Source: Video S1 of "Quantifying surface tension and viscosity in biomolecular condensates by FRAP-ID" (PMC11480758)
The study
The authors combine atomic force microscopy (AFM) with simultaneous epifluorescence microscopy to estimate surface tension and viscosity of protein condensates in vitro. The model is the prion-like domain of the EARLY FLOWERING 3 (ELF3) protein tagged with GFP, made to phase-separate by lowering pH and diluting. No cells are present.

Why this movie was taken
It is the example of the mechanical perturbation. Condensate droplets have fused and spread on a glass coverslip into a thin film (typically 1 to 3 µm thick in this study). A micrometric spherical (colloidal) AFM probe is pressed into the film at high force (above 10-20 nN) and quickly retracted. Single greyscale epifluorescence view: brightness is GFP signal, which the authors convert to local film thickness after calibration. Probe size and exact moment of indentation are not stated for this movie. The printed clock runs from 0 to 99 s over 500 frames (about 0.2 s per frame). Scale bar 10 µm.

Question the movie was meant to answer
How does the fluorescent film respond to indentation by the probe, where, and on what timescale?

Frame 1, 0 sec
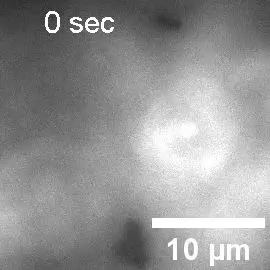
The material is a protein-rich liquid phase with no cells or membrane: the prion-like domain of the plant protein ELF3, fused to GFP. Many weak, transient contacts between these largely disordered chains probably hold the phase together while letting molecules rearrange, so droplets can fuse and wet glass as a film. In the plant, ELF3 belongs to the evening complex of the circadian clock, and other work links condensation of this domain to temperature sensing.

The experiment will push a colloidal probe into the film and withdraw it. Displaced protein should flow back as surface tension flattens the dent and viscosity resists, so the recovery time reflects the ratio of viscosity to surface tension, together with film thickness and dent size.

At the start, the film already appears uneven. GFP signal is strongest in a patch roughly 8 µm wide with several brighter spots, and falls in two small areas, above and below it, where the film is probably thinner or interrupted. The patch may be thicker condensate, but the probe could also contribute, by reflecting fluorescence or carrying adhering protein. A single frame cannot show whether contact has begun, nor whether this unevenness is relaxing or pinned.

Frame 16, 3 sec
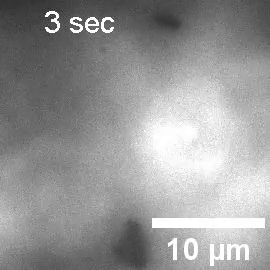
The film shows no dent or recovery yet: the two dim areas keep their place and outline, and the surrounding GFP signal barely changes. Gaps a few micrometres across that do not fill in 3 s suggest that the condensate flows back slowly there, or that its edge is pinned to the glass or blocked by something non-fluorescent.

The probe is probably coming closer, because only the bright patch changes. Its brightest area grows by about half over these 3 s, from roughly 18 to 27 µm², while the film elsewhere stays level. An extra spot on the side facing away from its brightest part is visible from about 1.5 s and is largely gone by 3 s, while the two brightest spots blur into one band. Steady growth over a still film fits light altered by an approaching probe better than film thickening. Small condensate droplets moving above the film could explain the flicker but not the growth as easily. Fusion of the two spots is possible, but the signal is near saturation there, so this frame cannot establish it.

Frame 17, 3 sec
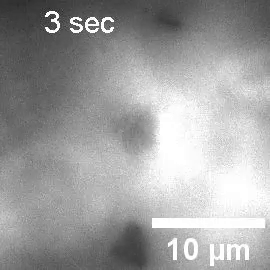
The film has very probably just been indented. Within less than a second, while the clock still reads 3, a roundish area about 4 µm across loses GFP signal beside the bright patch, where the film had been continuous. Nothing in the condensate's slow drift would open a gap this fast, so the probe has probably squeezed protein sideways. The dent stays brighter than the older gap below it, suggesting that some condensate remains there, although out-of-focus light could add to this. Whether the probe is still in contact or already withdrawing cannot be told.

Displaced protein might form a rim, but the strong signal lies on one side only. The patch also changes shape, and brightness rises across much of that side of the field, well beyond the dent. Light reflected by the moving probe or cantilever probably contributes, which makes drifting droplets a less likely cause of the earlier flickering spots. The two older gaps persist nearby, so the disturbance is mainly local.

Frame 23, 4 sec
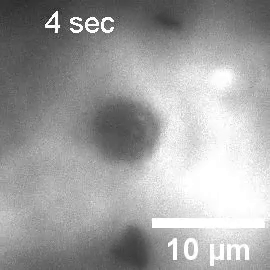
The probe has probably pressed deeper into the film. The dent holds nearly steady for most of this second, about 4 µm across and darkening slightly, then within one frame (about 0.2 s) becomes a darker, nearly circular hole about 5.8 by 5.4 µm. Most of the growth is on the side away from the bright patch, where the edge advances about 1.7 µm, while the edge beside the patch stays put. A sphere on a tilted cantilever can slide as it is loaded, which would open the film to one side like this. GFP signal also steps up across the field, as it did when the dent first opened, whereas retraction should take probe-related light away. Retraction that tears adhering protein off the glass is therefore less likely.

The hole is still brighter than the older gap below it, but stray light is added here, so a thin layer of condensate cannot be told from bare glass. Its round outline matches a spherical probe.

The bright patch leaves the dent's edge at the same moment, and a compact spot appears several micrometres away. The viscous film could hardly move protein that far so fast, so the patch was probably mostly probe-related light rather than thick condensate or a rim. The older gaps are unchanged.

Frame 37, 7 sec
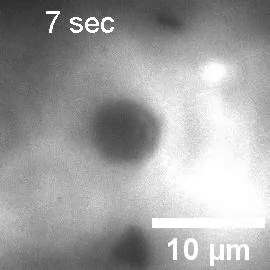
The probe is probably being held in the film, so the condensate has no chance to flow back. Over about 2.5 s the hole keeps its width, about 5.9 by 5.5 µm, to within the measurement error, and its edge does not move inward. The raised signal across the field, which stepped up as the hole enlarged, also stays constant, as expected if the probe has not been lifted. If it had already left, the same steadiness would mean that surface tension closes the hole too slowly to see in this time, or that the contact line is pinned to the glass.

The film shows no progressive thickening around the hole, so any displaced protein is either spread too thinly to see or hidden by the glare. The compact bright spot drifts slowly by just under 1 µm while the film and older gaps stay put, which suggests probe-related light, or a droplet, above the film.

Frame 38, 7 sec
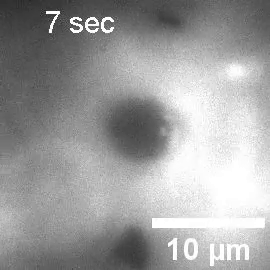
The probe is probably still engaged with the film and now moving sideways as it begins to withdraw. Within one frame the hole shifts about 1 µm toward the brighter side while staying round and about 5.4 µm wide, and the compact bright spot moves the same way by nearly 2 µm. The older gaps hardly move, so the whole film has not drifted. The shift reverses the one-sided growth seen at 4 s, as expected if the sphere slides back when the load is released.

GFP signal returns along the trailing edge, which advances more than 1 µm at once although it had not moved in the preceding seconds. Surface tension alone would tend to close the hole from all sides and gradually, so the probe is probably dragging or drawing condensate in behind it. Beyond the leading edge a faint grey crescent appears, perhaps film being thinned or partly shadowed by the probe.

Signal across the thinner film also falls in this frame, which fits a probe starting to lift and taking its stray light with it.

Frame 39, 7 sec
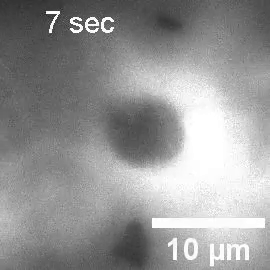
The probe has probably just pulled away from the film, leaving an indentation that surface tension now has to close. Within one frame the hole's leading edge advances by about 1 µm, taking in the faint crescent, while its trailing edge stays put. The hole is now slightly elongated, about 6.2 by 5.5 µm. The advanced part is a little brighter than the rest, so a thin layer of condensate may remain there. The crescent therefore now looks more like film being displaced than a shadow.

At the same time the compact spot vanishes and an intense patch reappears against the hole, much as before the jump at 4 s. The older gaps also look crisper, as if a veil of stray light had lifted. This return fits a probe that was pushed deeper and is now raised, though it may still be nearby. The patch probably includes probe-related light, perhaps also protein clinging to the probe, and saturation hides any rim of displaced condensate.

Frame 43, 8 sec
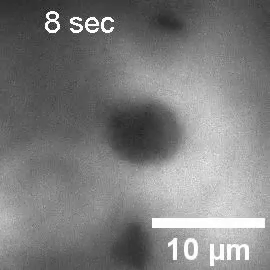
The probe has probably now moved well clear, leaving the condensate film to recover by its own flow. For most of this second nothing moves. Then, within one frame (about 0.2 s), the intense patch beside the hole vanishes and signal falls across the field, while the hole keeps its place and nearly its size, just under 6 µm wide. Several micrometres of viscous film could not drain that fast, so the patch was mainly probe-related light, perhaps with protein carried off on the probe. Away from the hole the film is now about a tenth dimmer than in the first frames, so the probe was probably already close enough to add light before contact.

With that glare gone, no sharp rim of piled-up protein surrounds the hole; displaced condensate has probably spread broadly into the film or left with the probe. The middle of the hole is at least as dim as the older gaps, so little protein remains there. Signal climbs gradually over 2 to 3 µm on the side toward the brighter film, so the probe left a sloping wedge of condensate there rather than a sheer wall. Closure is not yet evident.

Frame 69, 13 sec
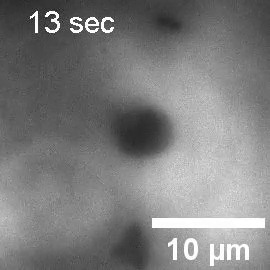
The condensate film is now visibly healing: protein flows back into the hole from all sides, with no probe-like jump, as expected if surface tension drives closure against viscosity. Over about 5 s the hole's outline at mid-depth shrinks steadily from roughly 5.9 by 5.0 µm to 5.0 by 4.2 µm, and the edge facing the brighter, probably thicker film advances furthest. The sloping wedge of protein on that side is steepening and filling first.

The darkest core, about 3.2 µm across, does not narrow yet and stays as dim as the older gaps or dimmer. The hole is therefore filling from its upper, outer margin rather than its floor rising evenly, and the protein has hardly begun to cover the barest glass.

The protein probably comes from the film nearby. On the thicker side, GFP signal falls by 3 to 4% in a broad band that reaches about 8 µm from the hole's centre, while film farther off on the thinner side does not dim. Bleaching would have dimmed both. Some of the displaced condensate was therefore probably spread as a low, wide swell that now drains back. The older gaps stay open, so they are probably pinned or blocked.

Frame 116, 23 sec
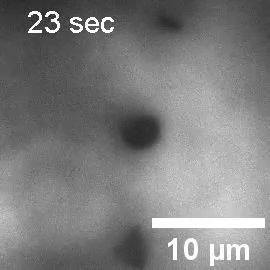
Condensate keeps flowing into the hole, and now the darkest core closes too. The mid-depth outline shrinks from about 5.0 by 4.2 µm to 3.8 by 3.4 µm over 10 s. Its mean width falls by roughly 0.11 µm per second, against about 0.15 in the previous 5 s, and the edge facing the brighter film advances most. The core keeps its 3.2 µm width until about 16 s, then narrows to 2.6 µm by 23 s. So the upper slope is slowing while the edge over the glass is only now getting under way. One likely reason is that the steepest part of the wedge relaxes first, after which a blunter front has to rewet the glass against friction.

The centre is still at least as dim as the older gaps, so the film is advancing inward rather than rising from the floor. The soft band on the brighter side has drawn in to a sharper edge. This favours a real film slope over defocus at 8 s. The far side stays more diffuse, perhaps because the film there is thinner and shallower.

The thicker film around the hole keeps losing GFP signal, by another few percent, as it supplies the hole.

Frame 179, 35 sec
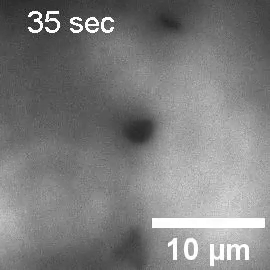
The condensate is still drawing inward from all sides. The hole's mid-depth outline shrinks from about 3.8 by 3.4 µm to 2.8 by 2.5 µm in 12 s, its mean width falling by roughly 0.07 µm per second, against about 0.11 before, with no further slowing within the interval. The darkest core narrows at the same pace, about 0.07 µm per second. The upper slope has therefore slowed to match the edge over the glass, and the hole now closes as one front. Protein probably has to flow through a shallow film wedge, where friction against the glass is strong, or its contact line rewets the glass slowly. A core that has not slowed gives no sign of stiffening.

The edge facing the thicker film still advances furthest, and the centre stays nearly as dim as before. The thicker film around the hole, out to about 8 µm from its centre, loses another 3 to 4% of its GFP signal, while most of the thinner film does not dim. This supports the surrounding film as the supply.

The lower gap brightens inside for a few seconds at the end of the interval while its margins stay sharp. Slow refilling is possible, but condensate drifting above the film would look the same.

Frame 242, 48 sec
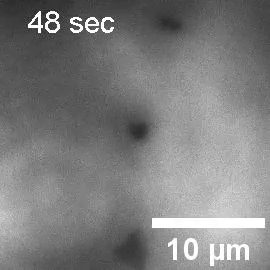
The condensate keeps closing the hole at a nearly steady pace. The hole shrinks from about 2.7 by 2.5 µm to 1.8 by 1.8 µm in 13 s and becomes almost round. Its mean width falls by about 0.06 µm per second, close to the previous interval's rate, and the darkest core closes equally fast. That gives no sign of progressive stiffening. The tighter curvature of a smaller hole probably helps drive closure, offsetting friction in the film wedge or at the contact line.

Opposite edges now advance by similar amounts, about 0.3 to 0.5 µm each, so the thicker film's lead has mostly gone. The centre remains dim, though at this size blurred light from the surrounding film makes any thin floor hard to detect. A grey shoulder persists toward the thinner film, probably a shallow depression still levelling.

The lower gap has darkened again by 40 s. Because its margins, the upper gap and the hole's edge kept their sharpness meanwhile, its brief brightening was probably condensate passing above the film rather than refilling or a focus change. The thinner film farther from the hole also gains several percent of signal at its outer end, so condensate is probably shifting there independently of the dent.

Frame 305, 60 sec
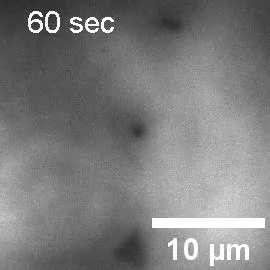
The condensate has nearly sealed the hole. Over 12 s the dark core shrinks from about 1.8 to 1.1 or 1.2 µm across, so its mean width falls by roughly 0.05 to 0.06 µm per second, close to the previous pace. The core stays round and in place, as expected when surface tension pulls protein in from all sides, and its steady narrowing still gives no sign that the material is stiffening.

GFP signal at the core's centre now rises gradually. Until now the core had been dimmer than the lower gap; by 60 s it is slightly brighter, partly because the gap itself has darkened. A thin protein layer may be starting to bridge the glass. Light blurred in from the film around so small a hole could do the same, so the moment of rewetting cannot be read from this.

The broad grey shoulder toward the thinner film outlasts the shrinking core. This shallow depression probably levels more slowly because its gentle slope gives surface tension little to drive flow. Both older gaps remain open, which supports pinning or obstruction there.

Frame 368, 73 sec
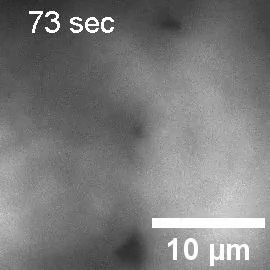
The condensate has all but closed the hole, about 65 s after the probe withdrew. Over these 13 s the hole changes mainly in depth of shading. Its core fades gradually from a distinct dark spot to a faint one roughly 1 µm or less across, now clearly brighter than the lower gap, which stays dark. Protein has therefore probably covered most or all of the glass there, and surface tension is now levelling a residual dimple. A remaining hole too small to resolve would look similar, because light from the film around it would fill it in. The fade shows no sudden step that would mark the moment the edges met.

The grey shoulder toward the thinner film is still there and now merges with the core, so local thickness is probably not yet fully restored, although this side of the film was already dimmer. Both older gaps persist while the fresh hole heals between them, which further supports pinning or obstruction there rather than immobile protein.

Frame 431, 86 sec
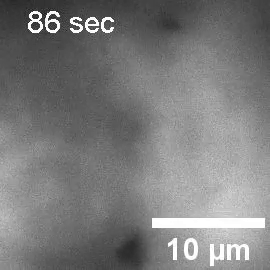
The condensate has now probably sealed over the glass, about 78 s after the probe withdrew. The faint core is still a small dark point at 77 s, fades further by the low 80s and can no longer be picked out at 86 s, without a sudden step. At the closing rate seen between 48 and 60 s, a 1.2 µm hole would shut at roughly this time, so the disappearance fits continued inward flow with no sign of stiffening. The lower gap stays sharp and becomes slightly darker over the same seconds, so defocus is unlikely to be hiding a last trace.

What remains is a broad, shallow depression about 3 µm across, blending into the thinner film. The protein there is probably levelling very slowly, because surface tension has little slope left to act on and a thin layer drags against the glass. Thickness is therefore not demonstrably back to its starting value, even though the film is probably continuous again. Both older gaps remain open.

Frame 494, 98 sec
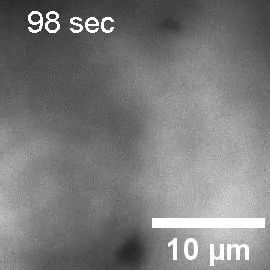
The condensate is finishing its recovery by levelling the last shallow depression, about 90 s after the probe withdrew. Over these 12 s its dimness fades gradually until it can hardly be separated from the thinner film beside it. No dark core returns, although the older gaps stay clearly dark throughout, so the closure seen by 86 s is probably real rather than a trace hidden by defocus. A very thin floor or submicrometre hole could still go undetected.

The remaining step in GFP signal between thicker and thinner film broadly resembles the unevenness present before indentation, so it probably isn't all residual damage. The probe opened the hole in a fraction of a second, while the protein needed well over a minute to flow back. That is how a viscous liquid driven by surface tension behaves, whereas an elastic solid would spring back with the probe and a plastic one would keep its dent. The older gaps stay open, probably because they are pinned or obstructed. The pinning is not absolute: the pointed end of the lower gap, which faces the healed hole, has drawn back by about 1 µm since the probe left.

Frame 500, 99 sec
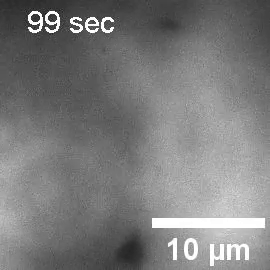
The condensate film shows no measurable change in the last second or so, as expected when only gentle slopes are left for surface tension to level against viscosity. No dark core reappears and both older gaps keep their outlines. A faint dimness a couple of micrometres across within the thicker film is barely above the noise and stays in place. It could be a slight residual depression or ordinary unevenness in thickness.

Over the whole movie, the probe opened a hole about 6 µm wide almost at once, and the film closed it over roughly 75 to 80 s. The upper slope of the dent relaxed fastest at first, whereas the darkest core waited several seconds and then closed at a nearly constant 0.07 µm per second. The thicker film out to about 8 µm dimmed by some 8 to 18% meanwhile, so the protein that refilled the hole probably came from there. That supports a viscous, still-fluid condensate, though the images alone give at most a ratio of surface tension to viscosity. Separating the two needs the AFM force data, and slow rewetting of the glass may have contributed to the closing time.

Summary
The GFP-tagged ELF3 prion-like domain forms a protein-rich liquid film on glass, probably held together by weak, transient contacts. At about 3 s the probe probably squeezed protein aside, opening a 4 µm dent. At 4 s a deeper push probably enlarged it to a nearly circular hole just under 6 µm wide. The hole held steady until about 7 s, then shifted sideways as the probe apparently withdrew, and the probe-related light vanished at about 8 s.

From then on, condensate flowed in from all sides, as expected if surface tension drives closure against viscosity. Mean hole width at mid-depth fell from about 5.4 µm at 8 s to 4.6 at 13 s, 3.6 at 23 s, 2.6 at 35 s, 1.8 at 48 s and 1.1 at 60 s. The darkest core held its 3.2 µm width until about 16 s, then closed steadily. It could no longer be picked out by 86 s, leaving a shallow depression that faded until 99 s. Meanwhile the thicker film around the hole, out to about 8 µm, lost 8 to 18% of its GFP signal, while whole-field signal fell by less than 3%. So nearby film probably supplied the protein.

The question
This movie answers partly. A hole opens in fractions of a second (3–4 s) where the film was continuous at 0 s. It then refills inward from its margin (13, 23, 35, 48 and 60 s), closing to below visibility about 75–80 s after withdrawal (86 s) and largely levelling by 99 s. The opening is confined to the probe's site, but the film responds more widely as it drains back. The location and overall timescale are clear.

Contact and withdrawal times are inferred, because probe-related light obscures the film until 8 s. Full recovery of thickness is not shown, because that light also spoils the 0 s baseline. Surface tension and viscosity cannot be separated without the force data.

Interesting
1. The older gaps stay open while a larger fresh hole closes between them. The lower gap nevertheless loses about 1 µm of its pointed end between 8 and 99 s and becomes rounder, while its interior ends darker and its margins stay sharp. The upper gap only becomes fainter. Pinned film edges may be creeping, or protein may be filling in around an obstruction. Persistence and the lower gap's retreat are both clear; the cause is not. Test by imaging over many minutes and on passivated glass.

2. The dent closes in two ways. Its upper slope relaxes fast at first (about 0.15 µm per second), but the core over the glass waits until about 16 s and then closes at a nearly constant 0.07 µm per second until 57 s. Film drag or slow rewetting of the glass could set this rate, and stiffening seems unlikely. In another movie of this study, two droplets about 4 µm wide, not spread as a film, merge to a nearly round one in about 10 s, which fits glass and thin-film drag but may involve different conditions. I am fairly confident of the pattern, not the cause. Test by varying film thickness and glass coating, and by repeating the indentation as the film ages.

3. No sharp rim of displaced protein remains at 8 s, but a broad band on the thicker side is brighter then than later. Its loss of signal is more than enough to account for what the hole gains, so much of the displaced protein probably spread as a low swell and drained back. Confidence is moderate, because glare hid the film before indentation. Some may also have left on the probe. Test by measuring calibrated thickness before and after, with the probe far away.

